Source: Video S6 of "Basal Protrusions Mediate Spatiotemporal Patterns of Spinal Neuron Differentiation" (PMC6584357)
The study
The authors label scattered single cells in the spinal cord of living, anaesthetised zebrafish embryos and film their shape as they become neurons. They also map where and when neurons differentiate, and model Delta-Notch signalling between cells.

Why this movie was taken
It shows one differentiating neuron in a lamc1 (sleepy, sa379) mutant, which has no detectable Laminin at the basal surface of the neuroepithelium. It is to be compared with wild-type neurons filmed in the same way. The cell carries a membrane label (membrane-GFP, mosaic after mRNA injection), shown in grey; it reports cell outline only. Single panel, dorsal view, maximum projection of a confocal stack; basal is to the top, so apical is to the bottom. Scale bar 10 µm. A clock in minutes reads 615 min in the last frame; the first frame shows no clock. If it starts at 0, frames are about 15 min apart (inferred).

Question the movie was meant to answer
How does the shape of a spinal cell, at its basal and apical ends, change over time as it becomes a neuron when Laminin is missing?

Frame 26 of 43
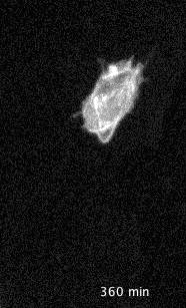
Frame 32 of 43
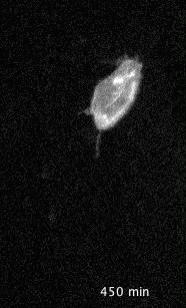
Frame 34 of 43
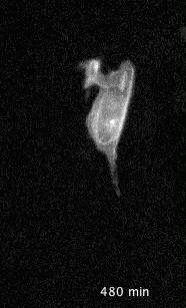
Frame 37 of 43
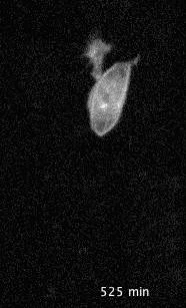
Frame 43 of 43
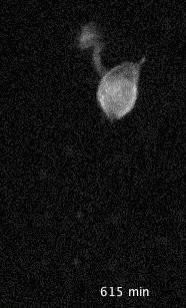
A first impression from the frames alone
The site of the probable axon may be marked about 90 min before the arm appears. At 390 min a long curled basal filament leaves a concave notch on this flank. At 465 min several filaments leave nearly the same place, and at 480 min the stout arm with a broad foot starts there, its base then staying within about 2 µm to 615 min. Between these times the cell sends its long processes apically (405-435 min) and this flank looks quiet. Inference: the site may keep a memory through the apical phase, which would mean that probing is not entirely random and that Laminin is not needed to keep the site.

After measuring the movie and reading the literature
Early filament does not reliably foretell the axon
In one zebrafish spinal neuron lacking Laminin, a thin filament appears near the future axon base 90 minutes early, but other places on the same cell sprouted filaments about as often, so there is no sign that it marks the site.

The enrichment test that the idea needs came out against it in the one cell available. The many-cell test, and any test of depth, actin or centrosome, cannot be run here.

What is seen is real. After apical detachment this lamc1 neuron rounds up and sprouts thin filaments. At 390 min one long curled filament leaves its basal-left shoulder. At 465 min several leave nearby, and at 480 min a stout arm with a foot emerges; the legend dates axon growth from 495 min. The arm's base then stays within 1.2 µm of its median in 10 of 10 frames.

The 390-min filament is not special. Its base is 2.3 µm from the later arm, but spikes lie equally near at 315, 330 and 360 min, and the notch is no deeper than dents at other times or on the other flank. Before the arm, from 315 to 450 min, the arm site had a filament base within 2.5 µm in 5 of 10 frames, against an average of 5.2 and a best of 9; 60% of positions did as well or better. Counting only the 21 long non-apical filaments gives 2 of 10 at that window (average 2.6), or 4 of 10 at 3 µm (average 3.0, best 5). An intensity map agrees (0.36 against 0.33), with the arm itself as positive control.

Some results lean the other way. Spikes recur near the shoulder in 4 of the 6 frames up to 390 min, and two of the scores are slightly above average. A weak regional bias would be missed with one cell, unblinded reading and a maximum projection.

Wild-type movies add no support: 0 of 2 testable cells show mark, lapse and return. The strongest pre-axon filaments point within 30° of the later axon in 5 of 24 frames (S1) and 1 of 9 (S2), against 19% by chance, though S1 builds up a bright axon-side face beforehand.

The source paper describes filopodia-rich round cells before axon formation; Figures 1, 2, 6 and S4 do not map filament bases. The nearest opened paper, PMC9638849, reports protrusions in many directions that become restricted to the axon site, and finds Laminin positions the axon but is not required to start it. The activity at 465 min fits that. What is left as new is a sequence in one cell that does not exceed chance. I hold ordinary probing then local restriction at about 80%, and memory at about 4%; cause is untested.

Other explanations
(1) Standing regional bias from an outside cue, without memory, about 13%. For: stereotyped axon site, early baso-ventral F-actin bias, unchanged dorsal-view axon position in lamc1 mutants; spikes in 4 of 6 early frames. Against: no enrichment measured here. (2) Cell-intrinsic memory through the apical phase, about 4%. For: 390-, 465- and 480-min bases within 3 µm. Against: all random-site tests null, wild-type movies at chance (1 of 9, 5 of 24). (3) Projection artefact (filament at another depth, or notch from an unlabelled neighbour), about 3% as sole account. For: single dorsal projection. Against: nothing decisive; untestable here.

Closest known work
PMC9638849 (Moore et al. 2022, related group, opened) is nearest. Same: transient pre-axonal protrusions 'in many directions at first' (−1 h 30 min), 'gradually restricted' to the nascent axon site; F-actin accumulates there first; Sly/lamC1 axon site unchanged in dorsal view, less basal and more ventral in transverse view; 'Laminin is not required for axon initiation ... but is a positional cue'. Different: it does not report one filament, a quiet apical interval and a return. What is left as new: only that sequence in one cell, which is not above chance. PMC3087191 (Randlett et al. 2011, opened): retinal neurons without Lamα1 show multipolar transient neurites before one becomes the axon; other tissue, neurite based. PMC1636330 and PMC13538037: abstracts only.

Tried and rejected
Tests the claim needs: (a) enrichment at the site against other positions in this cell: run, came out null; (b) the same in many cells, with other lamc1 cells: cannot be run; (c) depth of the filament and actin, PI3K or centrosome at the notch: cannot be run. Small-radius automated base finding put the arm inside the body mask, so a larger radius and hand reading were used. Notch depth rejected as marker; frames 34-37 are contaminated by the arm. Wild-type angular map partly clipped in S1, brightness jumps between frames 70 and 72. Hand readings unblinded.

